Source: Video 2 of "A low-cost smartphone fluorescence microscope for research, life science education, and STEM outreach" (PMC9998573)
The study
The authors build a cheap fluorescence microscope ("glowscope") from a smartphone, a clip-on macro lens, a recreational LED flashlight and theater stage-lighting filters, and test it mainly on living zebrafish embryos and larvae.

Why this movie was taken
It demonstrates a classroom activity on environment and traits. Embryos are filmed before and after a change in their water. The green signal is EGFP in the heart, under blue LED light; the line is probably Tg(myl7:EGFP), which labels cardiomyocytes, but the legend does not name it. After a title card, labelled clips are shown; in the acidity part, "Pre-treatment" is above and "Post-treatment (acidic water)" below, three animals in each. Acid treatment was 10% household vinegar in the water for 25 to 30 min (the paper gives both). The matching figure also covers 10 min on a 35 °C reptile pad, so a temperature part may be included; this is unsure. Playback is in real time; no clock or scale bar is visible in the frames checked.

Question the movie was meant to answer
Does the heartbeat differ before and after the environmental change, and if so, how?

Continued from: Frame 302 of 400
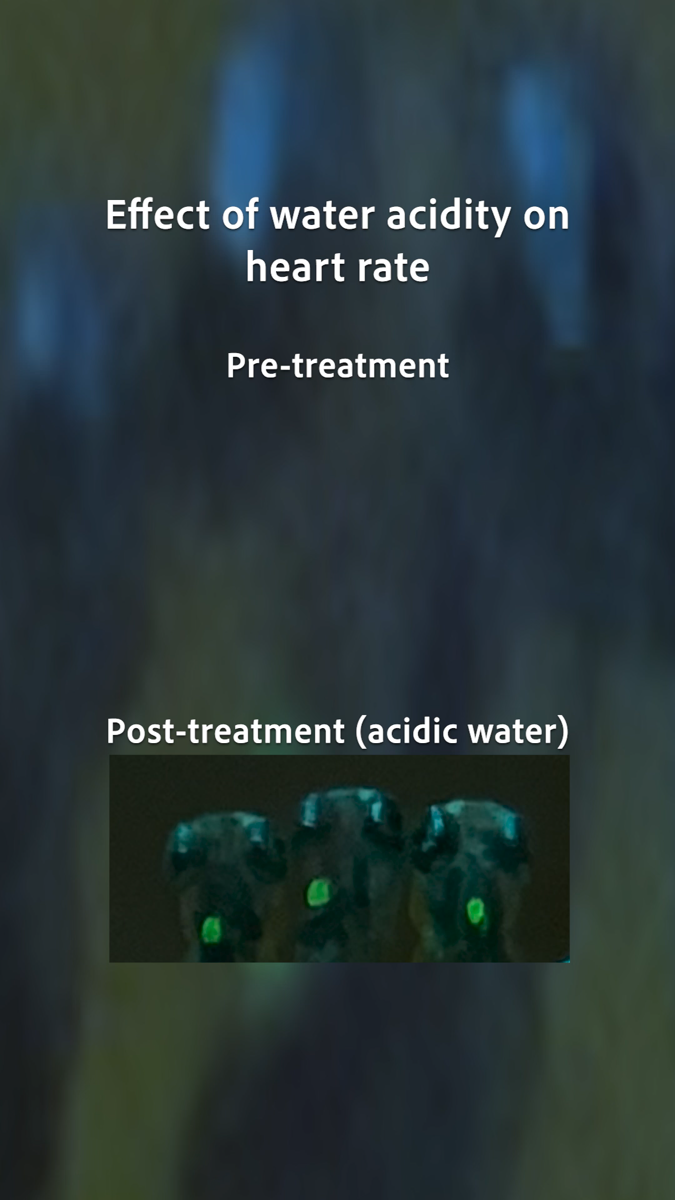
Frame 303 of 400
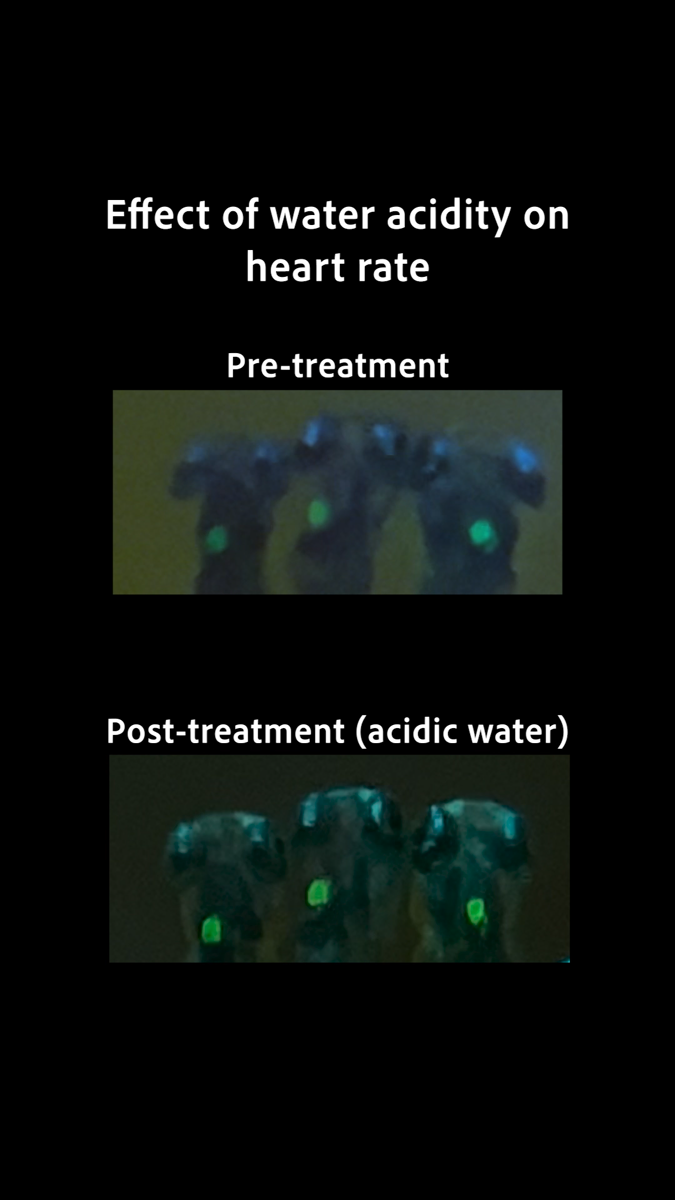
The untreated hearts are back after a single enlarged frame, which was an editing fault and not a cardiac event. EGFP again marks one heart in each untreated embryo. The middle heart is broad and somewhat dim, as expected one beat after its previous filled form, and the right one has a broad main patch with a faint fringe beside it, the possible atrium seen earlier. The picture has changed only as much as two ordinary frames would, and the rhythm carries straight through, so these beats can be joined to those before the gap.

After acid, the hearts have hardly moved in this step, which is too short to show a beat. The right heart's darker centre is distinct again, so its brief fading was probably image blur and not wall movement. The slower rhythm in acid is unaffected by the interruption.

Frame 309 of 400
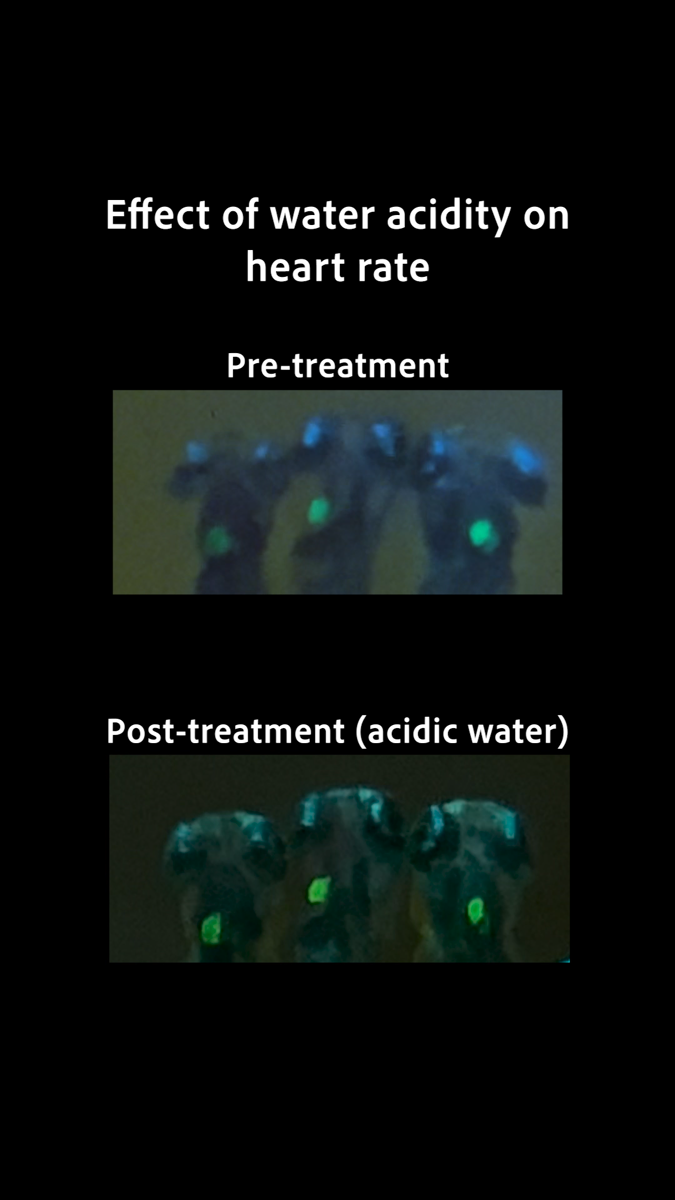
The hearts are each passing through part of a single beat, and these closely spaced moments leave little room for missed cycles. After acid, the left heart's EGFP patch goes smoothly from compact to a rim around a darker centre, as expected of a labelled wall stretching as its chamber fills. Over the same moments the middle heart narrows from its broad form to the slanted, notched one, probably contraction. Neighbours moving in opposite directions confirm independent pacemakers and rule out a shared camera shift. In the right treated heart the main patch barely changes, while the thin trailing fringe opens into a rounder loop, probably an atrium refilling.

Before acid, the left heart dims and spreads within about half the interval, then stays that way while its eyes do not dim. That makes exposure an unlikely cause and restores some weight to my earlier filling explanation, though moving out of focus could also contribute. The middle heart narrows and tilts, and the right heart's fringe persists. No heart completes a cycle, so the rate comparison is unchanged.

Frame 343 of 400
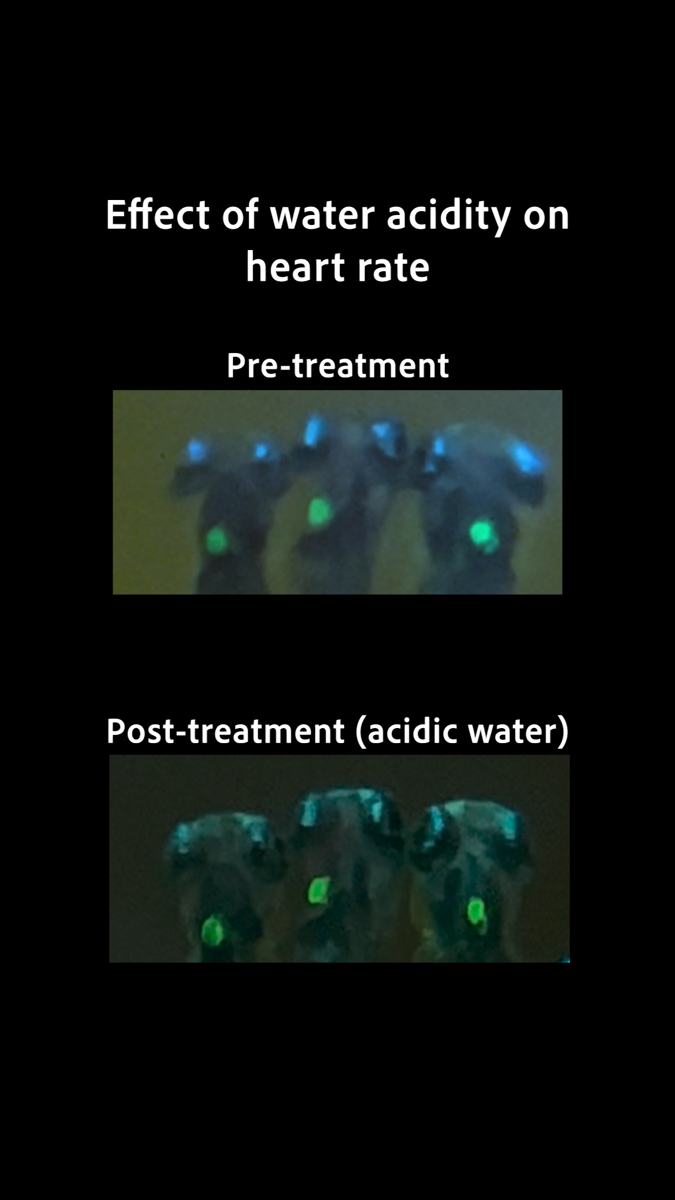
The pacemakers of all three embryos are slower in acid. The left treated heart's EGFP-marked wall forms a rim around a darker centre, spreads, closes, then repeats that order, with its widest, dimmest stages 22 frames apart. This fits regular filling and contraction. The middle treated heart broadens once and returns to its notched form; this broad phase comes 28 frames after the one just before the last interval, so its rhythm is slower than its neighbour's. The right treated heart's fringe rounds into a sac twice, about 20 frames apart, with the main patch changing in step.

Before acid, the middle heart becomes broad and dim three times, 14 frames apart, with tighter phases between, and the left one alternates between compact and dim, spread forms every 13 frames. The right one broadens about every 14.

Acid probably slows pacemaker depolarization, lengthening the time between beats, while excitation and contraction continue. In the right heart the presumed atrium slows together with the main patch, which argues against a ventricle that merely skips atrial beats. The movie cannot show whether cell pH or a wider stress response causes this.

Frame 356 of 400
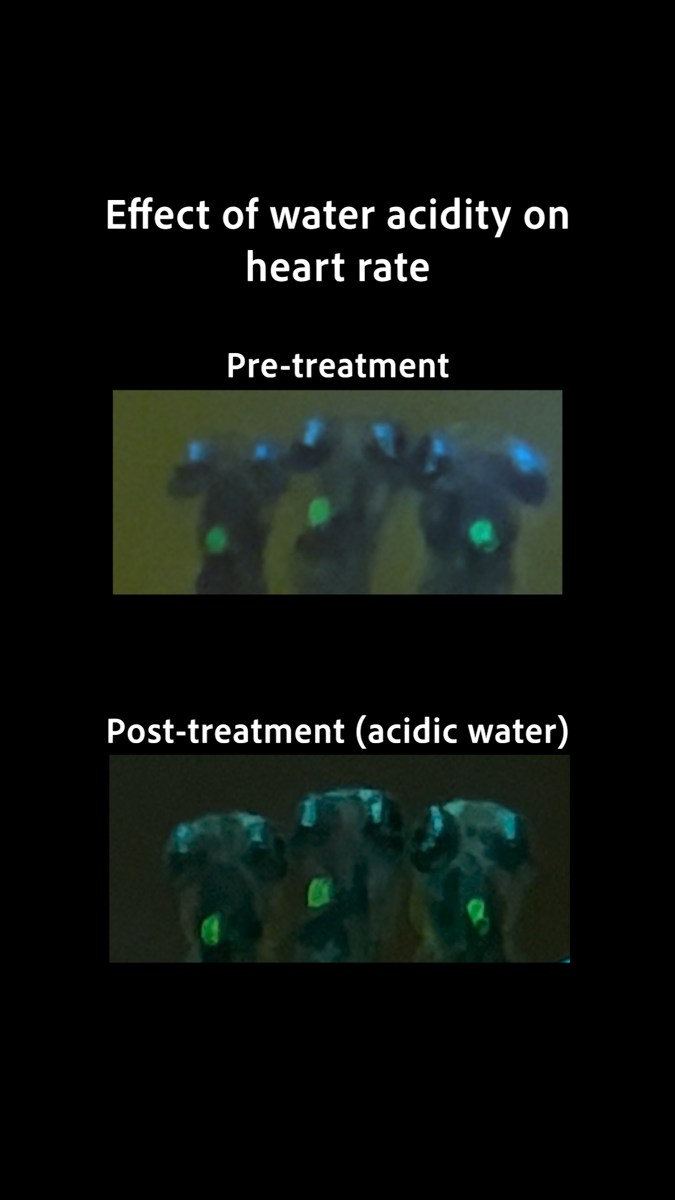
The untreated middle heart completes about one cycle while its acid-treated counterpart covers only part of one, again showing a slower pacemaker in acid. Before treatment, its EGFP patch goes from broad to compact and tilted, holds that form briefly, then spreads again within about 13 frames, close to my earlier estimate. After acid, the same animal's heart starts compact and notched and only broadens, as half of a 28-frame cycle should. The left treated heart goes from a rim around a darker centre to a narrow patch, probably contraction of the labelled wall, and its edges are only beginning to part again at the end.

In the untreated right heart, the fringe persists for most of the interval, then partly merges with a broader main patch, compatible with atrial emptying into the ventricle; its final dimming coincides with an exposure shift, so it is weak evidence. In the right treated heart, a thin fringe beside a smooth, tapered patch becomes a rounder sac beside a squarer one. That form last appeared about 21 frames earlier, against 14 for the untreated right heart's beat, so slowing is supported in all three animals.

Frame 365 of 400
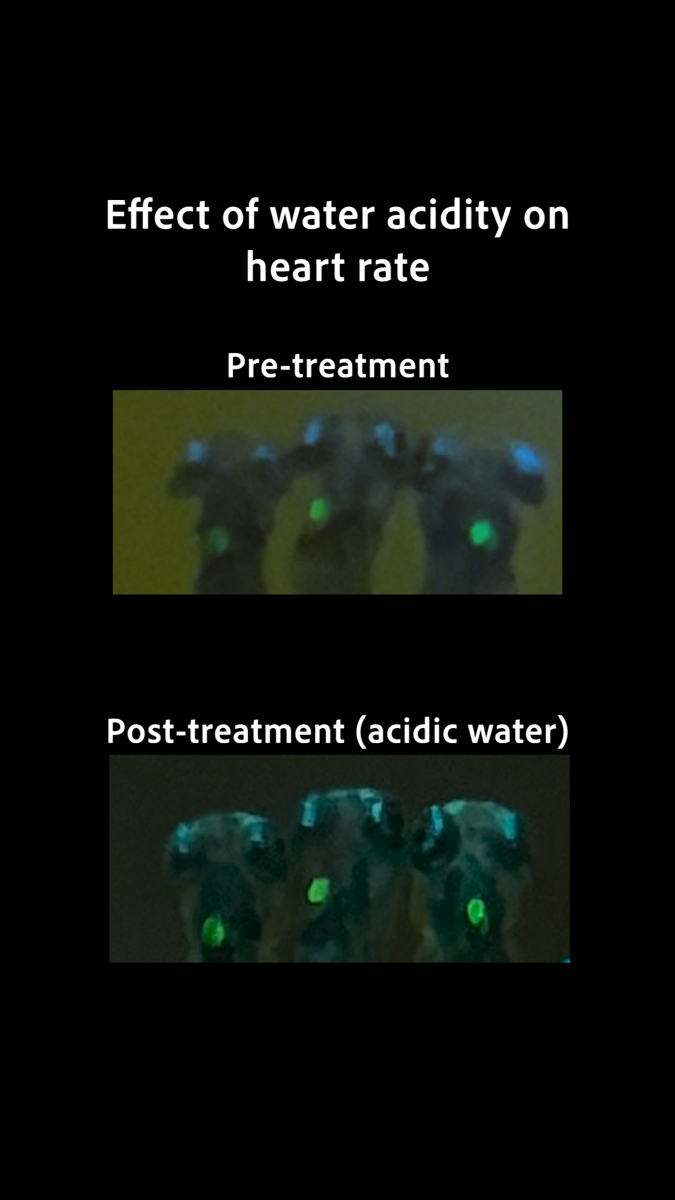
The acid-treated right heart appears to pass blood between its chambers. Its trailing fringe is a rounded sac at first, then collapses to a thin strip by the current frame, while the main patch becomes an oval rim about a darker centre. This fits an atrium emptying into a filling ventricle, although rotation of the heart could look similar.

The other treated hearts move oppositely: the left opens from a narrow patch, while the middle stays broad for about half the interval, then narrows to its notched form within about four frames. The untreated middle heart tightens over a similarly short time. If these are contractions, acid lengthens the interval between beats more than it slows myocyte shortening.

The untreated left heart spreads and dims before the later exposure drop, again suggesting filling. No heart clearly completes a cycle, so the rate comparison is unchanged.

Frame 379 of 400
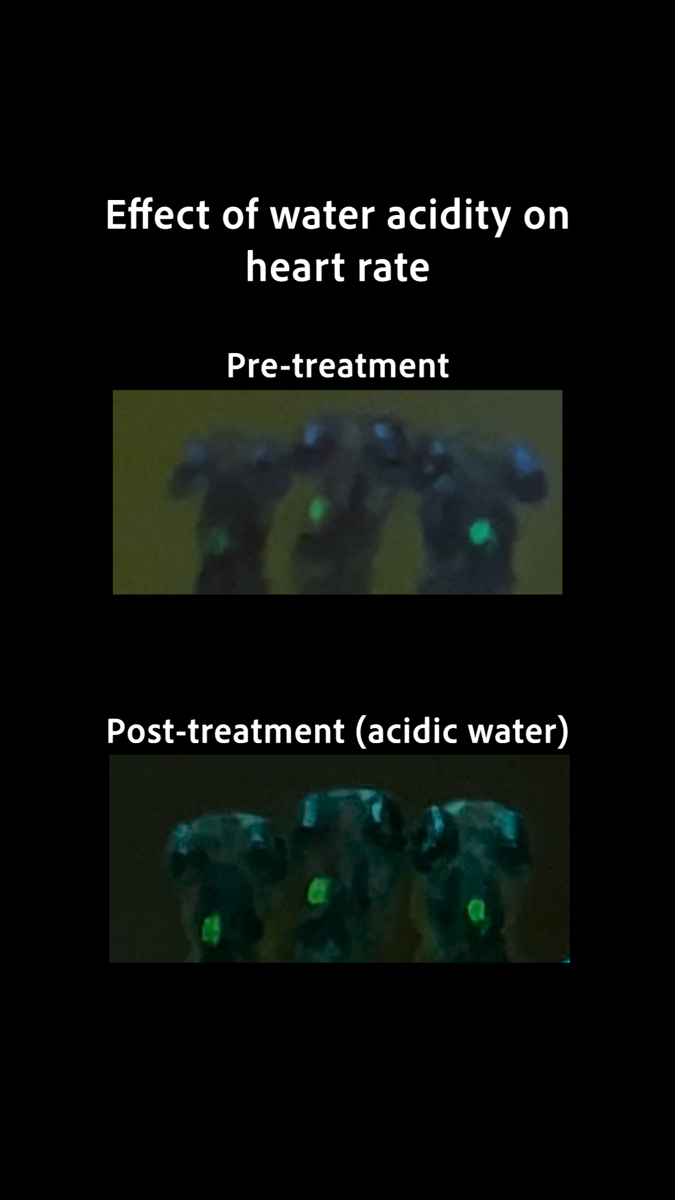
The untreated middle heart completes a whole beat in about 14 frames, while its acid-treated counterpart spends most of that time in one phase, again supporting a slower pacemaker in acid. Before treatment, its EGFP patch goes from compact to broad and dim, then tightens to a narrow, tilted form. Its right neighbour stays bright meanwhile, so exposure alone does not explain the dimming; the chamber probably filled and then contracted. After acid, the same animal's heart holds its compact, notched form and widens only slightly late on. This resembles the longer pause I suggested before, but compact shape alone cannot separate a pacemaker pause from prolonged contraction.

The left treated heart closes from a rim around a darker centre to a narrow patch, then shows a dimmer part beside it, probably the other chamber. Its open form came about 24 frames after the one before. In the right treated heart, the main patch becomes squarer and the fringe rounds into a sac again, about 22 frames after its last such form, probably a refilled atrium about to empty.

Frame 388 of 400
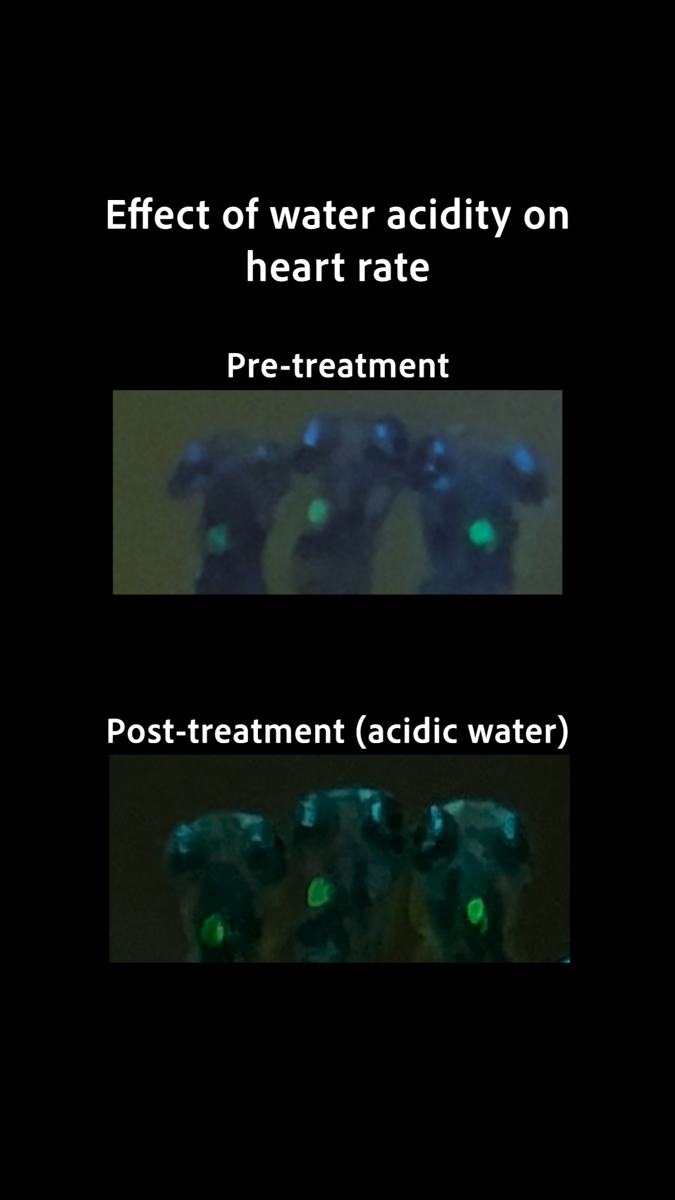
The middle embryo's heart is refilling in both conditions, and the timing again points to a slower pacemaker in acid. Before treatment, its narrow, tilted EGFP patch turns broad and pale within about five frames, one untreated cycle after its previous broad phase. In acid, the same heart loses its notch and widens gradually. It last reached this form 29 frames ago, in line with its earlier intervals of about 28, so its rhythm is slow but regular. Refilling also ends the compact phase I could not interpret, but does not show whether that phase was a pause or a prolonged contraction.

The untreated right heart's main patch rounds as its fringe fades, compatible with atrial emptying, although exposure shifts too. In the treated right heart, the fringe collapses from a rounded sac to a long, thin strip while the main patch changes from a squarer to an oval, slightly narrower rim. This fits an atrium that has emptied into the ventricle, which is then perhaps starting to contract; atrial refilling is not yet visible. The treated left heart widens from its narrow form into a dim rim, another filling phase.

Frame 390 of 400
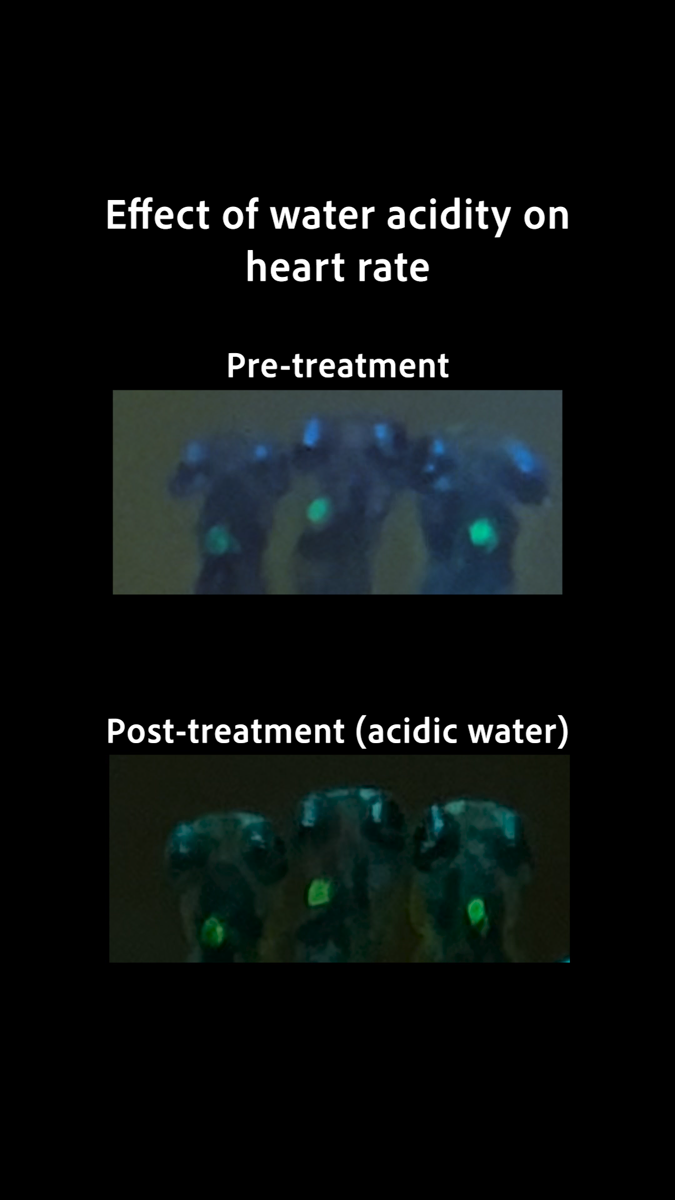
The untreated middle heart is probably leaving its filled state and starting to contract. Over two frames its EGFP patch goes from broad and pale to slightly tighter, brighter and tilted, the direction it took in earlier beats. The untreated right heart may be at a similar turn: a faint fringe reappears beside its main patch, compatible with the atrium refilling as the ventricle shortens. Exposure shifts over the same frames, so both brightness changes are weak evidence, and the middle heart's tilt counts for more.

In acid, the middle heart stays broad and becomes a little squarer, so its chamber is probably still filled or finishing filling. The left heart's outline rounds slightly after widening, and the right keeps its narrow rim and trailing fringe. This step is only a fraction of a beat in either condition, so it adds nothing to the rate comparison; slowing remains supported in all three animals.

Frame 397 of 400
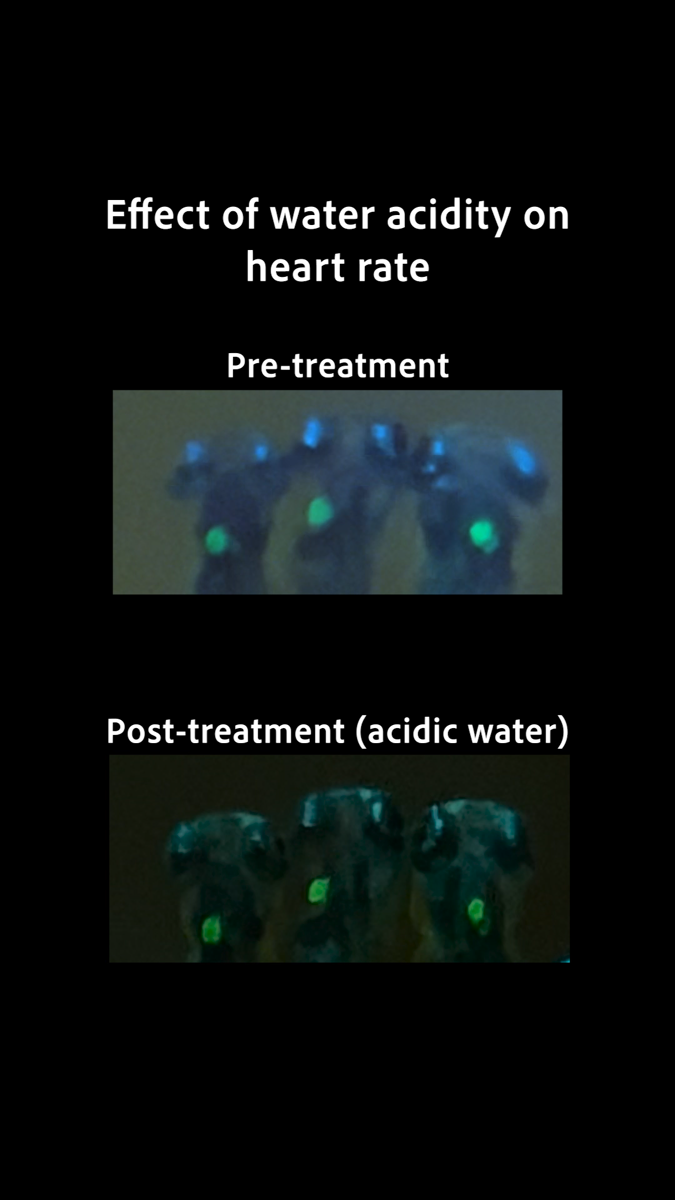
The untreated middle heart finishes the contraction suggested last time and refills, while its acid-treated counterpart is only now contracting. Before treatment, its EGFP patch stays narrow and tilted for a few frames, then becomes broad and upright, so the filled form returns roughly 13 frames after the last. In acid, the same heart goes from broad and square to its notched form midway through the interval, about 30 frames after its previous such narrowing. Slower pacemaking therefore remains the best reading for this animal.

The treated left heart's rounded rim narrows over the same frames, probably also contracting. It moved opposite to the middle heart earlier, so their relative timing has drifted, as expected if separate pacemakers run at different rates.

The untreated left heart tightens from a dim, spread form, and the right one's fringe becomes clearer, compatible with atrial refilling. In the treated right heart, the thin fringe opens into a rounded sac while the main patch stays compact, the atrial refilling that should precede its next ventricular filling.

